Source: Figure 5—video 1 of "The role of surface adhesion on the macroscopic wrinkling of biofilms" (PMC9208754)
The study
The authors grow biofilms of the bacterium Pseudomonas aeruginosa (PAO1 wild type) in microfluidic channels made of PDMS on a glass slide (500 µm wide, 100 µm high), supplied with dilute tryptone broth at 25 °C. They study what determines the three-dimensional structure of the biofilm, in particular the channels within it.

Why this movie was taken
It is a close-up of a living biofilm that has a channel network, taken to look at activity inside it on a short time scale. It is a single grey-scale transmitted-light panel with no fluorescent marker evident; grey levels show optical contrast only. It is probably high-speed brightfield (the paper's motion analyses used 1000 or 2000 frames per second), but mode, frame rate, playback speed, biofilm age and flow during this clip are not stated. No label says which bright or dark areas are channels. Some frames are repeats. Scale bar 25 µm.

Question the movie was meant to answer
Is there any movement in this part of the biofilm, and if so, where is it and does it have a preferred direction?

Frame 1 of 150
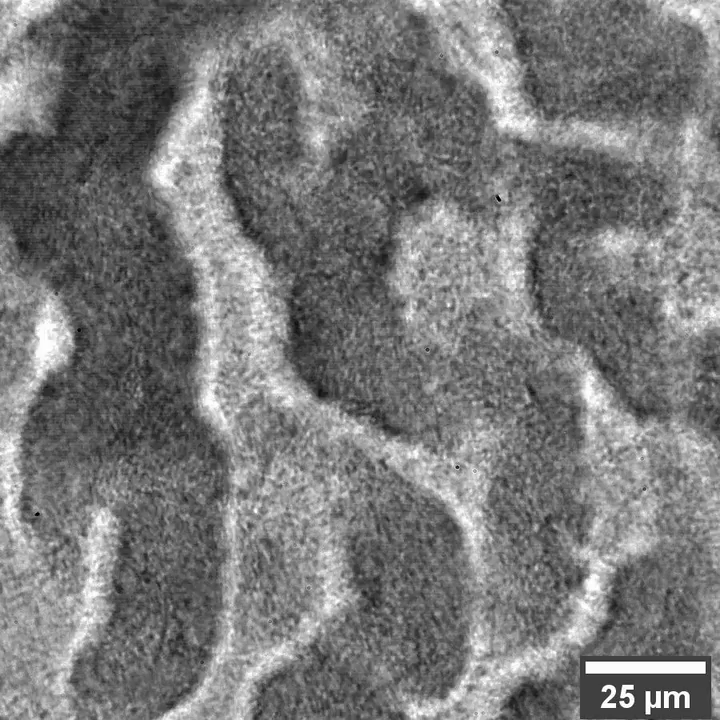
This is a living Pseudomonas aeruginosa biofilm, made of rod-shaped cells about 1–2 µm long held in a matrix they secrete of polysaccharides, proteins and extracellular DNA. The matrix glues cells to each other and to the channel wall, so growth in a confined film builds up compressive stress. In thin films that stress can be relieved by buckling: the sheet lifts off where adhesion gives way and folds, leaving hollow, fluid-filled spaces. Such channels could carry nutrients and give cells released from the matrix room to swim with their single polar flagellum.

The biofilm is already folded here, with branching, joining bands from a few to nearly 20 µm wide winding between broader domains often 25 µm or more across. Sharp borders suggest abrupt changes in thickness or density, probably fold walls, but contrast alone does not say which side is hollow. Both regions have a fine grain near the size of single cells, so either could hold bacteria.

A single frame cannot separate swimming cells from packed, immobile ones. The following frames test this: matrix-bound cells should keep their pattern, free swimmers should reshuffle it in all directions, and flow should carry it one way along the channels.

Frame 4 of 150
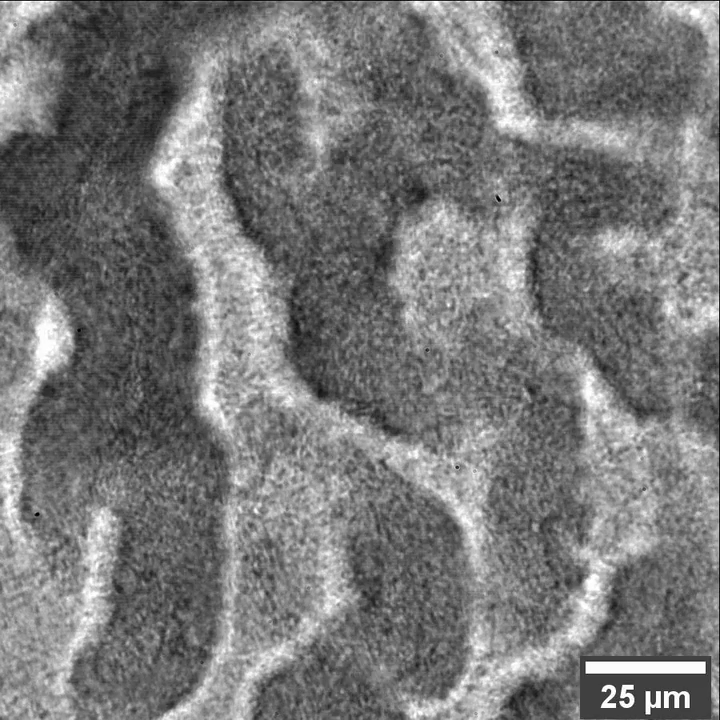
The folded framework holds still while cell-sized material inside it is moving, and only in certain places. Every band and border keeps its shape and position over these frames, as expected of cells cross-linked by matrix and stuck to the walls; growth and buckling are far too slow to show here.

The grain is replaced from frame to frame in the domain between the long branching band and the lighter island, in the domain further right between two lighter bands, and across the upper end of the long band itself. There it changes about four times or more as strongly as in the middle of the island, in the long band below its bend, or in the equally dark strip beside that band. Camera noise would not respect such borders, so the cells or fluid in these places are probably mobile.

A dark, rod-like mark in the right-hand domain blurs slightly but stays where it is, with moving grain beside it, so it looks anchored. The grain shows no shared drift, so there is no sign of bulk flow. Swimming in a confined space and Brownian jostling would both fit.

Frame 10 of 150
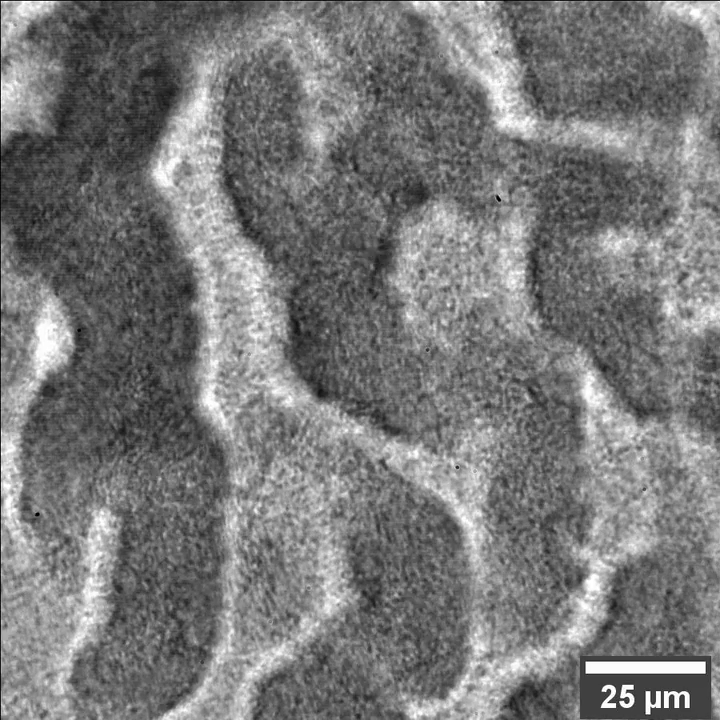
Mobile cells fill most of the domain between the long branching band and the island, but not all of it. Next to the band a dark strip roughly 3–15 µm wide keeps its grain, and beyond that strip the grain is largely replaced from frame to frame. The border between moving and still material therefore lies inside the dark domain and not at the band's bright edge. The matrix probably still holds cells in the strip, and the space where they are free begins further out.

Most of the island's interior is also still, mottling included, while the grain changes around its flanks. Below the short upper band a few dark flecks sharpen within a patch that was already faintly dark, so this may be a fixed spot with cells moving over it.

No fleck can be followed along a path, and the grain does not drift together along the domain, so motion in mixed directions fits better than bulk flow. The rod-like mark near the upper end of the right-hand domain keeps its place.

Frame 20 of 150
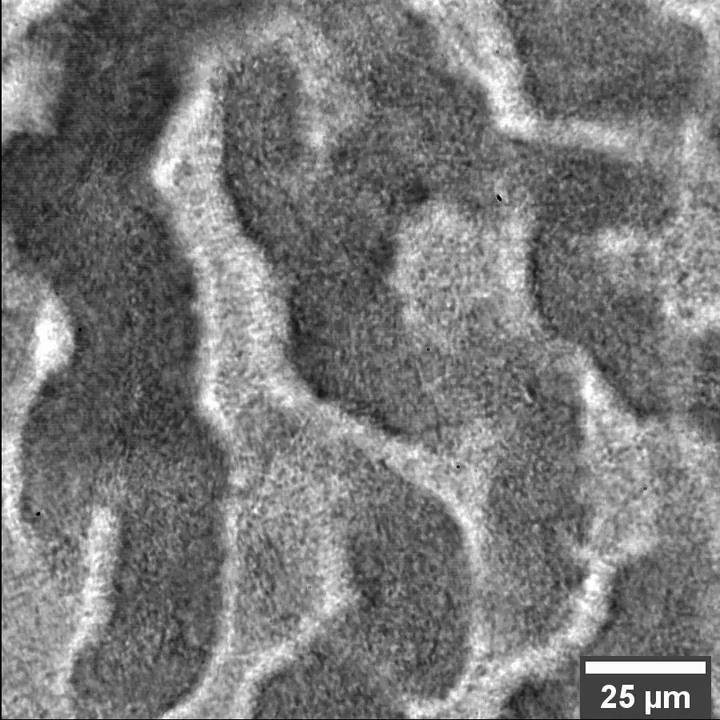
The biofilm's architecture holds still again, while the cell-sized grain inside it keeps changing without a shared direction. Every band and border stays put, although image stabilisation may hide small movements of the whole biofilm. A dark patch several µm across above the island also persists, so it is probably a fixed dense spot or fold and not a passing cluster.

The upper end of the long branching band now shows that motion does not follow brightness. Above the bend its grain turns over as strongly as in the darker domain beside it, and the faint cross-striping there varies, whereas below the bend the band's texture keeps its place. Mobile cells probably lie inside, above or beneath the upper end, and the matrix holds the rest of the band.

The rod-like mark in the right-hand domain changes little in outline and stays in place, as a tethered cell or small crease would. No cell can be followed from one place to another, so swimming and Brownian jostling both remain possible, and steady flow still has no visible support.

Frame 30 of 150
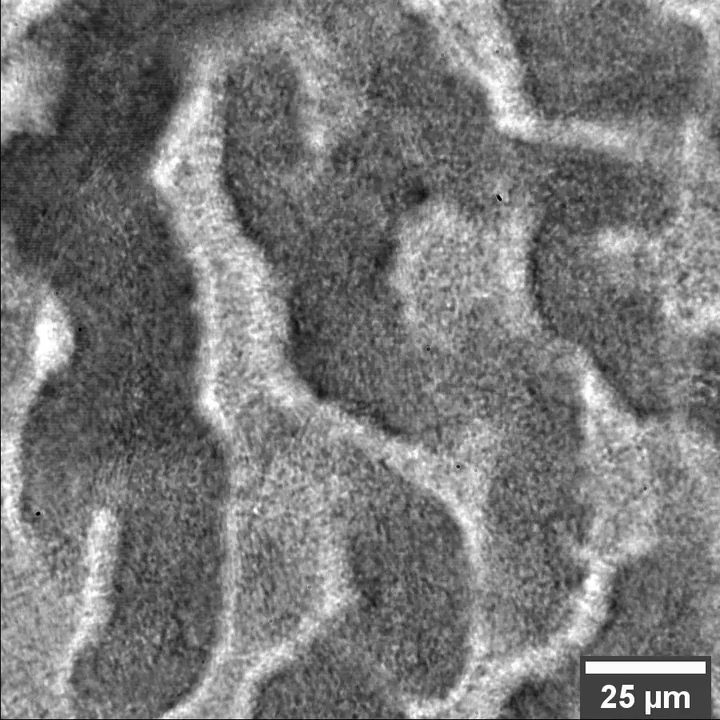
The biofilm holds the cells of its long branching band, below the bend, much more firmly than those in the domain between that band and the island. Along this part of the band, the ring-like feature at the bend, much of the cross-striping and a small dark speck lower down all stay in place, as expected of matrix-bound material or a fixed fold surface. In the neighbouring domain the grain changes about four times as strongly from frame to frame, with no common heading. The dark strip that lies directly against the band is as still as the band itself, so brightness alone does not mark what is held.

The rod-like mark in the right-hand domain becomes blurred and more patchy late in the interval, but its dark core and the pale line beside it are still in place. An object fixed there, with mobile cells passing over or beside it, explains this better than a bacterium swimming off.

Reshuffling without drift fits confined swimming, Brownian jostling or both, better than steady flow.

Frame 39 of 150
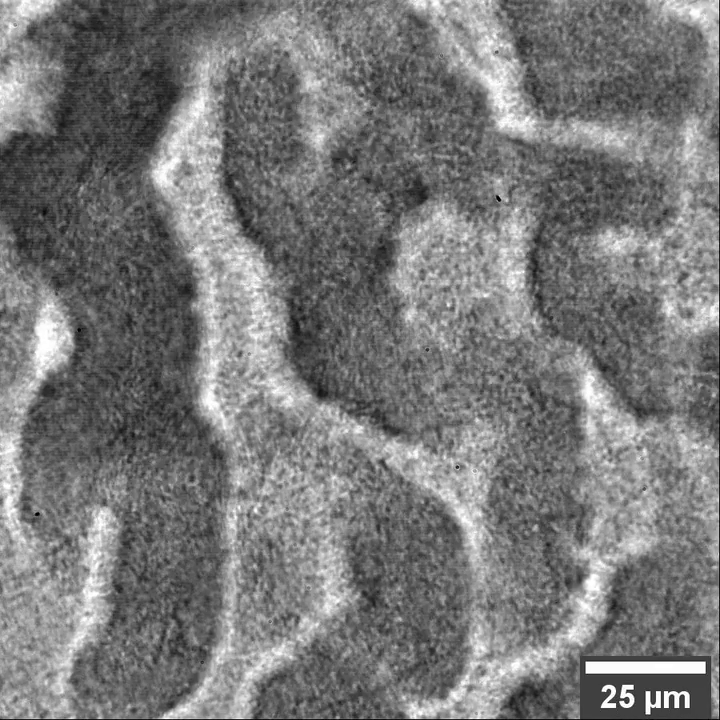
The biofilm still shows a fixed framework with shifting, cell-sized material inside it. The band's borders, its ring-like features at the bend and much of its cross-striping persist, as matrix-held material should, while the grain in the neighbouring domain keeps being replaced without a common heading.

The clearest change is along the island's flank facing that band. A dark margin lies there throughout, and for a few frames it extends into a streak more than 10 µm long that nearly joins the dark patch above; then the upper part of the streak fades and the margin remains. It is too long for one typical *Pseudomonas* cell, so it may be several cells briefly lining up or crowding along the border, or a shift in focus along a fixed edge. The patch varies slightly in outline but keeps its place.

Sharp black specks shift together by about 0.2 µm against the still biofilm, so they are probably in the optics. Confined, undirected cell motion remains the best reading, with no sign of steady flow.

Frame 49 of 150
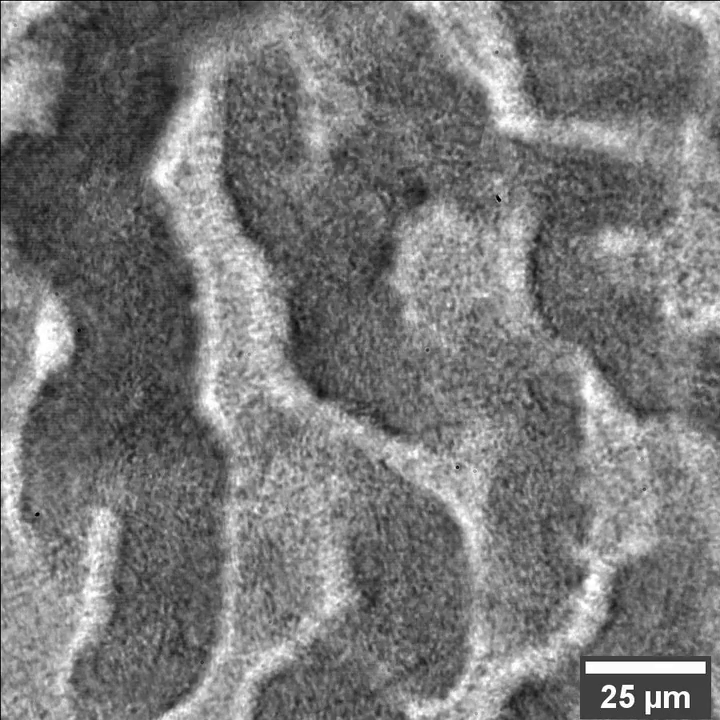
The biofilm remains in the same state: a framework that holds still, with cell-scale material inside it that reshuffles but goes nowhere. At the bend of the long branching band, the border, the ring-like feature and the short rungs just above it persist, so this material is probably held by matrix. Towards the band's upper end the rungs vary in clarity while the grain around them turns over, which suggests mobile cells above or below a fixed fold surface. The rungs do not travel along the band, so they give no sign of a wave or of flow.

The broad domain on the outer side of the bend is split. The paler, coarser-grained patch above the short neighbouring band, and the region to the outside of the bend, change as strongly as the domain beside the island. Further out, next to the outermost bright band, equally dark material hardly changes. Fine camera line noise crosses both parts, so it cannot explain the difference: cells are probably free in one part and held in the other.

The dark patch above the island varies in outline but stays put, which favours an attached cluster or fold over a passing group of cells.

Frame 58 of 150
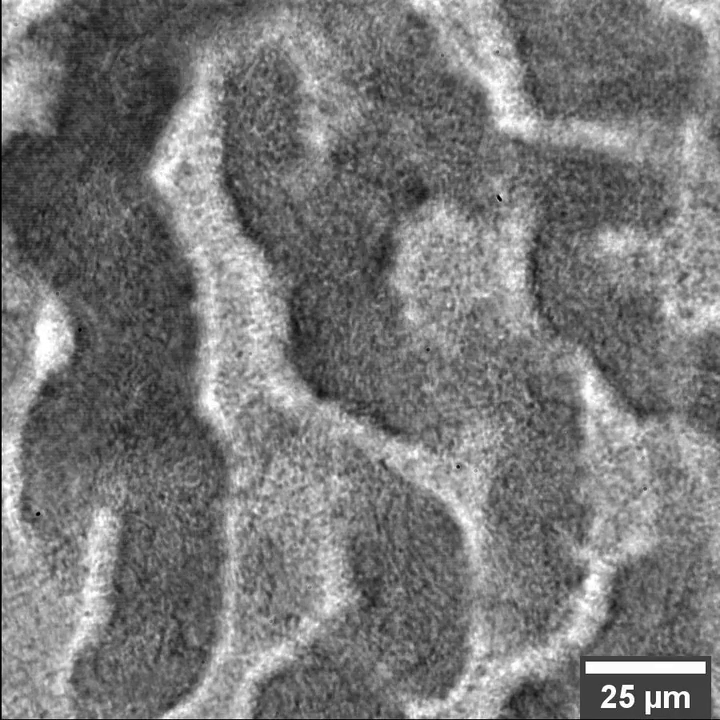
The biofilm shows no new activity over this interval: its folded framework stays put, and the cell-scale grain inside keeps changing without net transport. In the broad domain beside the long branching band, the grain between the band and the tip of the short neighbouring band breaks into small streaks that form and vanish from frame to frame. The paler patch they cross neither spreads nor drifts. A fixed difference in thickness or depth, with mobile cells in or over it, would explain this, whereas a cloud of swimmers carried by flow should move or disperse.

By contrast, the small dark speck inside the long band remains in place, as matrix-held material would.

Brief parallel streaks near the short band's tip might be cells lined up side by side, but they do not advance together, and diffraction could produce similar stripes. Confined, undirected motion remains plausible; swimming specifically is still unproven because no single cell can be tracked.

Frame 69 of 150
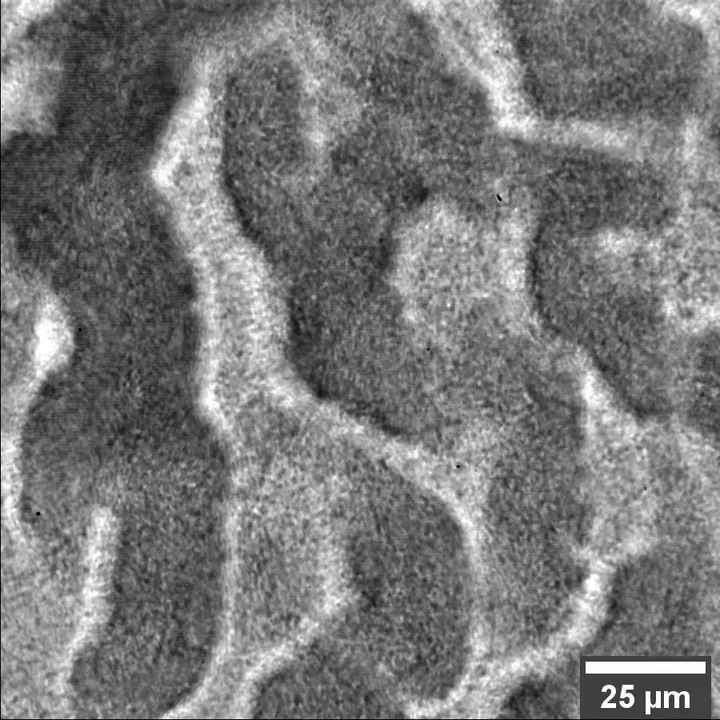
The biofilm remains in the same state, with a still framework and cell-scale contents that rearrange without being carried anywhere. The paler zone between the short band's tip and the long branching band keeps its place and outline. The fine streaks within it change length and orientation from frame to frame, and none advances toward either band or along the domain. Averaged over this zone the grain moves by less than 0.03 µm per frame, although about half of its pattern is still recognisable one frame later. Steady flow should have shifted that pattern, so it is argued against here.

The long band keeps its borders and most of its cross-striping below the bend, as matrix-bound material should, although the dark speck within it varies slightly in clarity.

Bacteria jostling or swimming within a confined space would explain this turnover. Because no streak can be followed as one cell, active swimming still cannot be separated from Brownian motion.

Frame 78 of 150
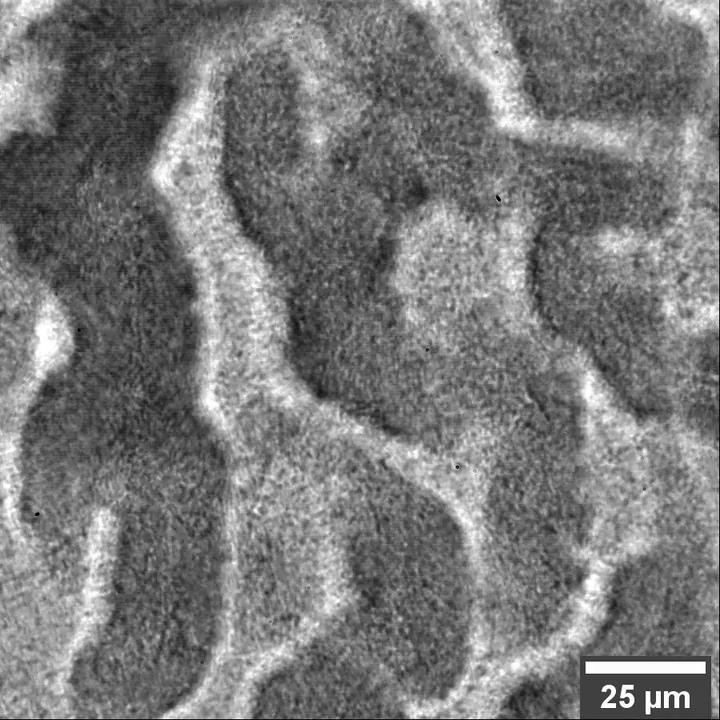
The biofilm keeps its folded framework, and cell-scale material is still reshuffling within it without net transport. Beyond the still strip beside the long branching band, small bright and dark flecks come and go in the domain facing the island, but none can be followed across it and the flecks share no heading. In the band, the dark-centred ring at the bend and most of the rungs just above it stay in place, as matrix-bound material or a fixed fold wall would. This contrast still favours looser cells in the domain, jostling or swimming in a confined space.

The slanted mark near the upper end of the right-hand domain is present through the interval, at the place where it began the clip. Its dark line becomes longer and thinner, reaching about 8 µm by the end, which is long for one *Pseudomonas* cell. A crease, or cells end to end along the border of the moving zone, fits better than a single tethered cell.

Swimming remains unproven.

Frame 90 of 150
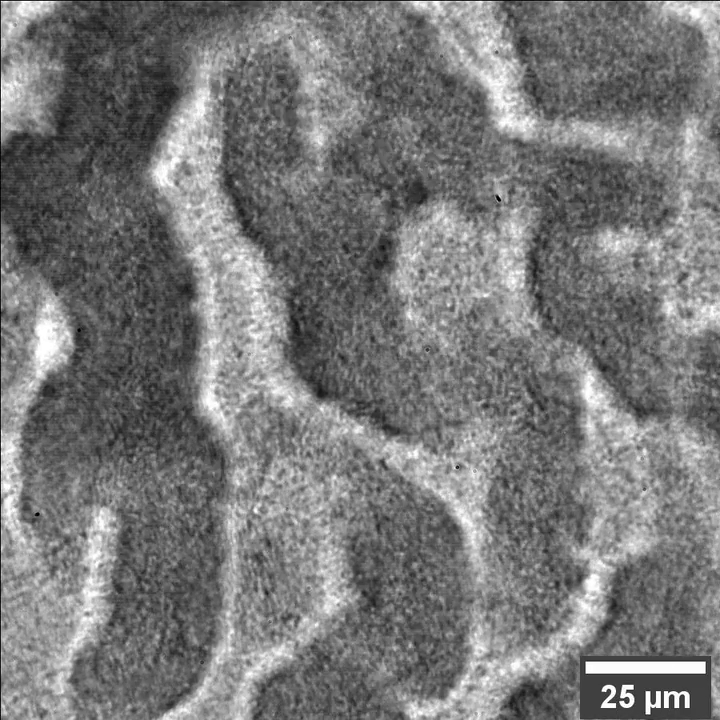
The biofilm stays in the same state: its folds do not move, and the cell-scale grain between them keeps being replaced without travelling. In the domain between the long branching band and the island, the dark flecks below the short upper band lose contrast by the end, leaving a faintly dark patch at the same place. None leaves a path, so a fixed irregularity with cells moving over it fits as well as flecks that dispersed.

Along the island's flank facing the band, the dark margin varies in length and darkness but stays at the same border, and the patch above it ends rounder and more distinct in the same place. Because darkening recurs there, my earlier idea of cells briefly lining up is weaker; a fixed fold edge or attached cluster, with mobile cells or focus changing its contrast, fits better.

The slanted mark in the right-hand domain loses some of its sharpness but remains in place. Undirected, confined motion is still the best reading, without evidence of steady flow or proof of swimming.

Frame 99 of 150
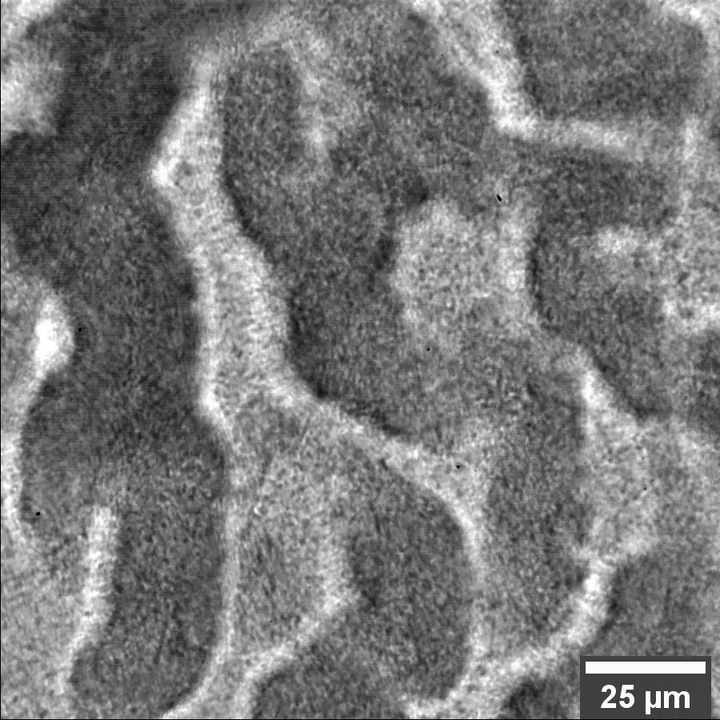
The biofilm is still in the same state: the matrix-held folds stay put while the cell-scale grain between them is reshuffled without being carried anywhere. The long branching band keeps its borders, the dark-centred ring at its bend and the rungs just above it. In the domain facing the island, the flecks are replaced from frame to frame, with no shared heading and no path that can be followed.

The patch above the island loses the rounder outline it had gained and spreads slightly toward the island's edge, while the dark margin on the flank darkens again at the same border. Such back-and-forth change at a fixed site fits a fold edge or attached cluster, with cells moving in or over it or small focus changes, better than a group of cells passing through.

Steady flow therefore remains unsupported. Confined, undirected motion is still the best reading. Noise alone would not stay confined to the same places, but swimming cannot be separated from Brownian jostling.

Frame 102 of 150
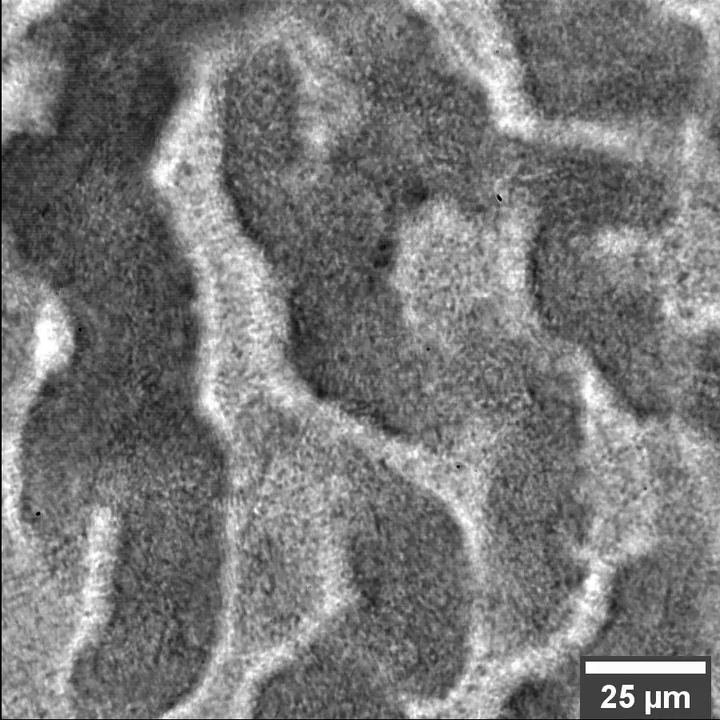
The biofilm's state is unchanged over this short interval: the matrix-held folds stay put, and the cell-scale grain between them turns over without net transport. In the broad domain beside the long branching band, the paler zone above the short band's tip keeps its place while the streaks inside it are replaced, again with no shared heading. Where the long band narrows beside this zone, fine cross-stripes persist at the same spot, as fixed material or a diffraction pattern at a fold edge would.

On the island's flank, the dark margin, continuous at first, ends as separate dark spots about 1–2 µm across, and the patch above also looks more broken up. Spots of that size could be single cells or tight pairs attached along the border, with mobile neighbours or small focus changes altering how they merge. This slightly favours an attached cluster over a smooth fold edge, but the site flickers repeatedly, so it is not a distinct event. Swimming remains unproven.

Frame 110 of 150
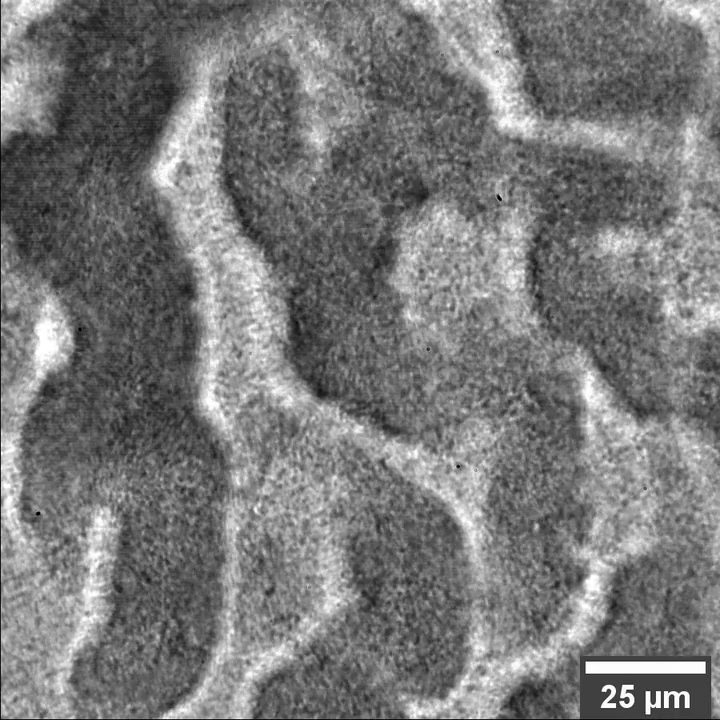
The biofilm remains in the same state: its folds hold still while the cell-scale grain between them is replaced without being carried anywhere. In the broad domain on the outer side of the long branching band, the paler zone above the short band's tip keeps its place, and the streaks within it re-form at different angles without advancing.

The motion does not stop at the band here. Where the band is narrow its fixed cross-stripes persist, yet the grain turns over just inside it, in the lighter domain of the fork, up to a small bright arc that stays put throughout. Beyond the arc the lighter domain is still. Mobile and anchored material therefore lie only micrometres apart, although they could also overlap at different depths, with free cells passing above or below the narrow fold.

On the island's flank, the separate dark spots fade and are no longer distinct by the end, with no departure path. This weakens my suggestion that they were attached cells; mobile cells or small focus changes at a fixed border explain the recurring flicker as well. Steady flow remains unsupported and swimming unproven.

